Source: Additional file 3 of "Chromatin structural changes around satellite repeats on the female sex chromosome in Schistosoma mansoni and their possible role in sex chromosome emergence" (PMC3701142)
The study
The authors compare DNA sequence, repeat transcription and chromatin (histone marks) in males and females and across life-cycle stages. In one part they treat adult worms in vitro with trichostatin A (TSA), a histone deacetylase inhibitor, and also watch the worms' behaviour.

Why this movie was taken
By its caption it is the mock-treated control for the companion video of worms in 100 µM TSA. The text cites the additional files under different numbers, so the assignment rests on the caption. Adults were recovered from hamsters by portal perfusion, kept ten per 250 µl RPMI medium, and given the same volume of ethanol (the TSA solvent) without drug. They were filmed after 5 h with an ordinary digital camera on a stereomicroscope. One worm is in view, in a single panel, with no stain or fluorescent marker. The worm's sex, strain, frame interval and scale are not given; no clock is printed.

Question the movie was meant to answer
How do adult worms look and move after 5 h in culture with solvent alone, for comparison with drug-treated worms?

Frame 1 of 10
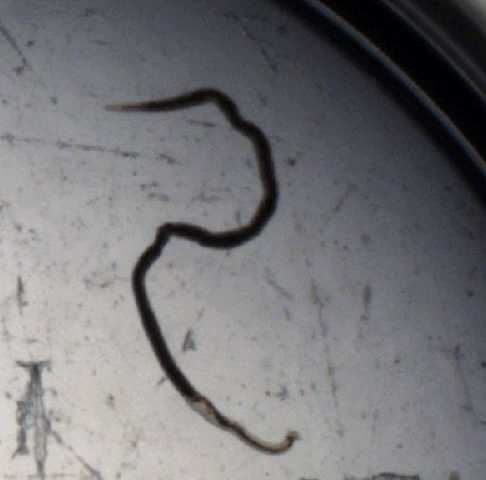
This is an adult schistosome, and its form points to a female, though the record gives no sex: the body is thread-like, without the broad, folded gynecophoral canal of a male. The thin, pale end with the small hooked knob is probably the head, where the oral and ventral suckers sit. The clear, swollen patch behind it probably marks the ovary, where the two gut branches pass to either side before joining. Behind that, the body is opaque nearly to its tapering, translucent tail, as expected from a gut full of hemozoin, the dark pigment left from digested haemoglobin, together with yolk-producing vitelline tissue.

Schistosomes have no skeleton. Circular, longitudinal and other muscle fibres beneath the syncytial tegument work against the body's tissue and fluid under nerve control, and in the host the suckers grip the vein wall. The TSA experiment asks whether blocking histone deacetylases disturbs worm behaviour; this worm received only ethanol, so it shows the effect of solvent and 5 h of culture.

The worm now lies extended in an S, with sharp local bends and smooth outlines. Unequal muscle shortening on opposite sides could hold these bends, but one frame cannot separate active contraction from a resting posture.

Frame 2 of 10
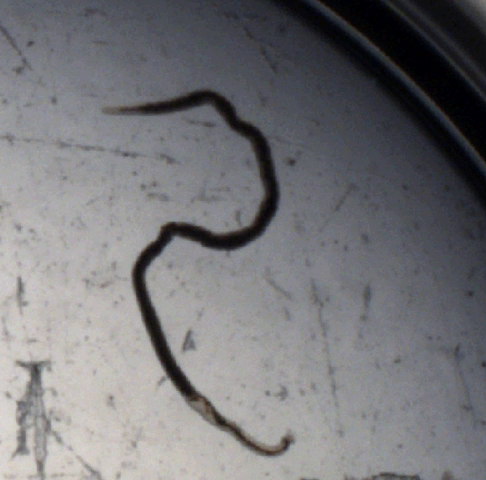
The worm is making small movements, strongest at its two ends and weak in between. The probable head has drawn back toward the body by about a third of a body width and its hook sits a little lower, while the clear patch behind it has shifted by only about half as much, so most of the change lies in the neck between them. Longitudinal muscle shortening there, perhaps more on one side, would explain it. At the other end, the tail and the bend leading into it have shifted together by about a quarter of a body width, keeping their shape. That could be weak contraction farther forward or passive drag in the medium.

The rim of the well and the background marks stay in place, so the worm itself moved. The central bends keep their form and shift by no more than about a quarter of a body width, which fits either steady muscle tone or a passive resting posture. No wave of contraction is visible along the trunk, and with an unknown interval, the speed cannot be judged.

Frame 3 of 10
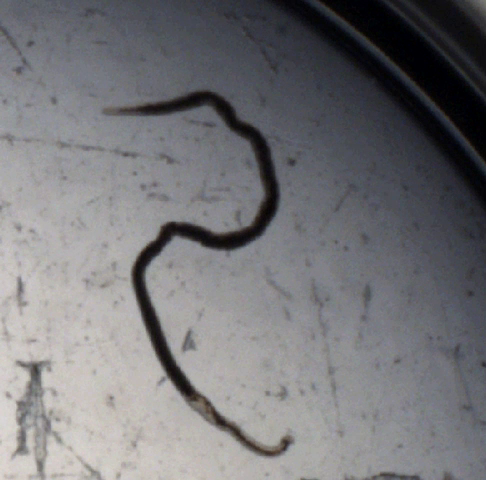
The worm is nearly still over this interval. The probable head, its hook and the clear, probably ovarian patch keep their places, so the neck shortening described earlier neither continues nor relaxes here. In the hind body, the bends nearest the tail differ by only a small fraction of a body width, too little to call a contraction.

Holding the bends costs little if the worm simply rests on the dish with relaxed muscle. Steady tone in the longitudinal fibres would look the same, and only a later change of shape could help separate the two. The body shows no local thinning or swelling that would mark a travelling contraction.

Together with the earlier small head movement, this suggests intermittent activity, though the unknown frame interval leaves the length of the pause open. For the comparison, a brief lack of movement cannot by itself be taken as a TSA effect, since this solvent-only worm also pauses.

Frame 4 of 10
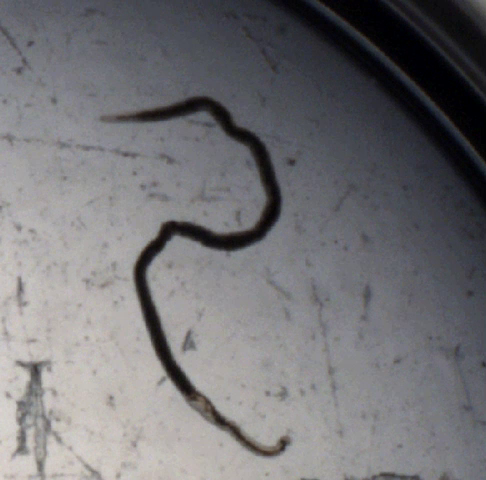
The hind body is moving again after the pause, and the change looks like a slight flexing of its large loop. The whole limb from the tail tip to the bend before the outer turn has moved by about half a body width toward the middle of the worm, nearly as one piece and keeping its form, so the loop has closed a little. The outer turn has become about a tenth sharper and has pushed slightly outward. The kink at mid-body and the clear, probably ovarian patch stay in place.

Longitudinal muscle shortening on the inner side of the outer turn would probably do this, folding the loop there and carrying the hind limb and tail along passively. A current in the medium could also push a relaxed tail, but the sharper turn makes local muscle action somewhat more likely. The trunk shows no clear thinning or swelling, so a travelling contraction remains unsupported.

At the other end, the probable head's hook has shifted by about a fifth of a body width. The solvent-treated worm therefore seems to keep making small, local, intermittent movements, without crawling.

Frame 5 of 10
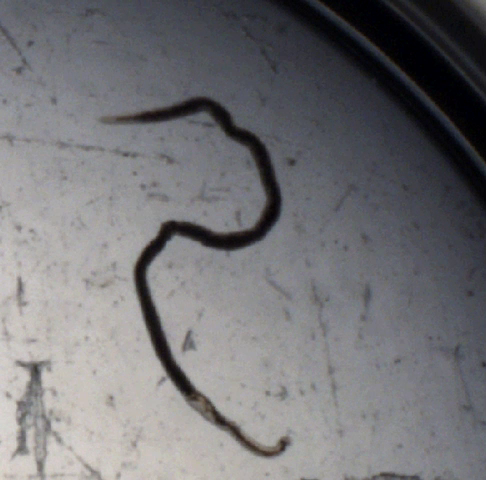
The worm has paused again and is holding the flexed posture it reached in the previous interval. The large hind loop keeps its sharpened outer turn, the mid-body kink and the clear, probably ovarian patch stay in place, and the tail tip differs by only about a tenth of a body width, too little to count as a movement. The probable head's hook is also unchanged.

The loop has not sprung back, so the earlier flexing was not a brief twitch followed by recoil. Longitudinal muscle on the inner side may still be holding it. Equally, the muscle may have relaxed, leaving the soft body lying where it was placed, with little elastic force or flow to straighten it. This second pause supports the earlier reading of intermittent activity in solvent alone, although the unknown frame interval could hide movements that returned to the same posture.

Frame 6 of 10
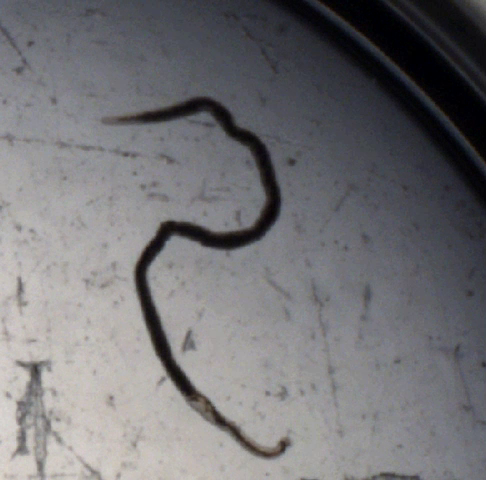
The worm is almost at rest, but its hind body has begun a very small, coordinated shift. The flexed hind loop keeps its sharpened outer turn and is no straighter. However, the mid-body kink and the base of the loop have moved slightly away from the outer turn, and the tail tip has drawn back toward its first bend, each by about a tenth of a body width. The clear, probably ovarian patch and the hook at the probable head hold their places to about the same degree. The trunk keeps an even width, with no sign of a travelling contraction.

This shift is opposite to the sideways push of the earlier flexing, so it could be slow elastic relaxation of the loop, weak new muscle shortening nearer the middle, or a relaxed body settling on the dish. The frames cannot choose between them. The loop as a whole has not reopened, so any restoring force is weak. This solvent-only worm therefore moves little between sampled frames even when it is not fully still, although movements between the frames could be missed.

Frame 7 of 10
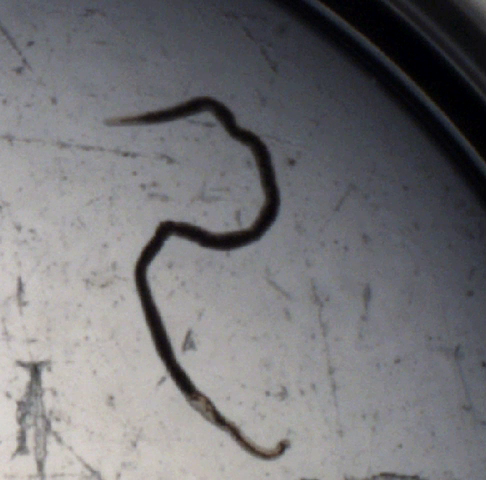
The worm's hind body continues the small shift it began in the previous interval, now more clearly. The tail tip has drawn back toward the first bend by roughly a fifth of a body width. At the same time the base of the loop and the mid-body kink have slid headward by a similar distance, and the outer turn has eased back inward by about a tenth. The clear, probably ovarian patch stays in place and the hook at the probable head shifts too little to read. The stretch from kink to head therefore looks about one hundredth shorter.

Slight shortening of longitudinal muscle ahead of the kink would probably do this, drawing the hind trunk forward without moving the front. A push from flow would not by itself shorten the body, but a small tilt out of the plane could make it look shorter, and a relaxed body could settle a little. The trunk shows no travelling thinning or swelling, so if muscle is acting, its action is weak. The solvent-only worm has still not crawled or uncoiled.

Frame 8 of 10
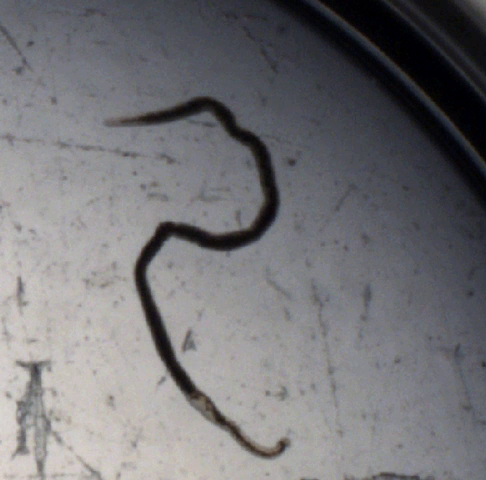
The worm is again almost still, so the shift of the hind body in the previous interval has nearly died away. The tail tip, the mid-body kink and the big loop keep their places to within less than a tenth of a body width. What little motion remains at the kink runs in the same direction as before. At the probable head, the hook keeps its form and the neck differs too little to count as a contraction.

The pattern of dark and clear tissue around the probably ovarian patch looks slightly different, though the amount of clear tissue is about the same. Muscle squeezing the gut branches beside the ovary could shift pigment this way, but a small roll of the body or focus could also do it, so this is not evidence of gut peristalsis.

The body does not spring back to its earlier length or shape. In solvent alone, this worm holds its posture through several sampled intervals, and stillness alone cannot show whether its muscle is relaxed or under tone.

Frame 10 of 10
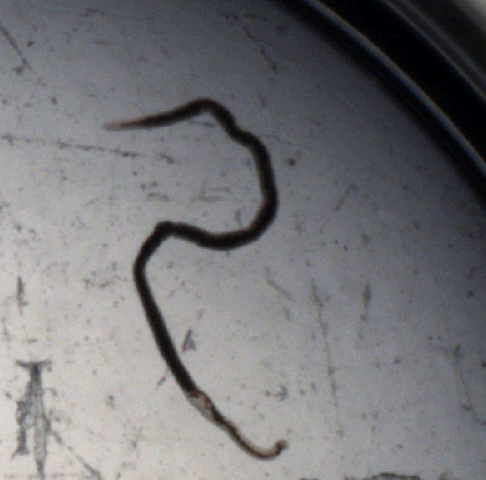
The worm ends the sequence with another small movement, and both ends and the front trunk take part. The probable head's hook has drawn back by about a quarter of a body width and looks a little tighter, while the clear, probably ovarian patch has slid back toward mid-body by only about a tenth. The bend ahead of the mid-body kink has moved toward the kink by about a fifth, and the tail has swung inward by about a quarter. The rim of the well and the background marks stay fixed, so this is not camera drift.

Slight shortening of longitudinal muscle in the neck, with the trunk bowing as it is pushed back, would probably explain the front. Gentle flow could still shift a relaxed body, though the tighter hook and a slight loss of overall body length favour some muscle action. The gut strand beside the patch looks more continuous, but rolling could cause that.

Across the sampled frames, this solvent-only worm keeps its S-shape and makes only small, intermittent movements, without crawling.

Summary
The worm is probably an adult female: thread-like, with a clear, likely ovarian patch behind the neck and a dark trunk, as hemozoin-filled gut and yolk tissue would produce. Schistosomes move by muscle fibres beneath the syncytial tegument working against soft tissue and fluid under nerve control. After 5 h in solvent, this worm mostly holds an S-shape. With no clock or frame interval, time can be given only by frame. In frames 1 to 2 the probable head draws back and the tail shifts. Frame 3 is nearly still. By frame 4 the hind loop flexes at its outer turn and carries the hind limb inward, and frame 5 holds this posture. From frame 5 to frame 7 the tail tip draws back and the base of the loop slides headward, slightly at first and then more clearly. Frame 8 brings little change, and frame 9 appears to repeat it. By frame 10 the neck, front trunk and tail have shifted again. Over the whole sequence the tail tip moves by little more than one body width and the probable head by slightly less than one. The body looks about 2% shorter at the end. Weak local shortening of longitudinal muscle probably explains this, although flow, settling or tilt could contribute.

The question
The movie answers the question partly. With solvent alone, this worm looks intact at this resolution, with a smooth outline and even trunk, and it moves little: small shifts (frames 2, 4, 7 and 10), little or no movement between (frames 3, 5, 6 and 8), and no crawling, coiling or travelling contraction. Active movement is likely but not proven. In the companion video of a worm in TSA, the treated worm moves more per frame, not less: its tapering tail end sweeps to and fro, reaching three to four body widths from its start, and its trunk looks more knobbly. That comparison does not suggest that TSA paralyses worms by 5 h, but one worm per condition, with unstated sex and frame intervals, cannot show that TSA excites them. This control may also be unusually quiet: in another study, solvent-treated adults made about seven gross movements per minute (PMC3542114).

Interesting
1. The small movements mostly add up in one direction. From frame 1 to frame 10 the two ends come closer together and the projected body shortens, more ahead of the kink than behind it, while only the outward push of the loop reverses. Shortening is harder to explain by flow than by slow tonic contraction, but tilt out of the plane could mimic it; I favour contraction only moderately. Filming longer at known intervals beside a killed worm, and adding a drug that paralyses schistosome muscle, would separate them.

2. The two ends move more than the middle: about one body width each, against about a third at the mid-body kink and a tenth at the base of the loop. Neural drive could be stronger at the ends, or the middle could simply rest more firmly on the dish. The pattern is fairly clear, its cause is not. Tracking curvature along many worms, on surfaces of different friction, would test this.

3. The dark trunk and visible probable ovary suggest a mature female, now without a male in view. In schistosomes, pairing maintains female reproductive development, and females regress in culture (PMC3283563); males also carry females, so lone females may behave differently. I am moderately confident of the sex and less so of maturity. Carmine staining with confocal imaging, and filming paired and single females, would test both.

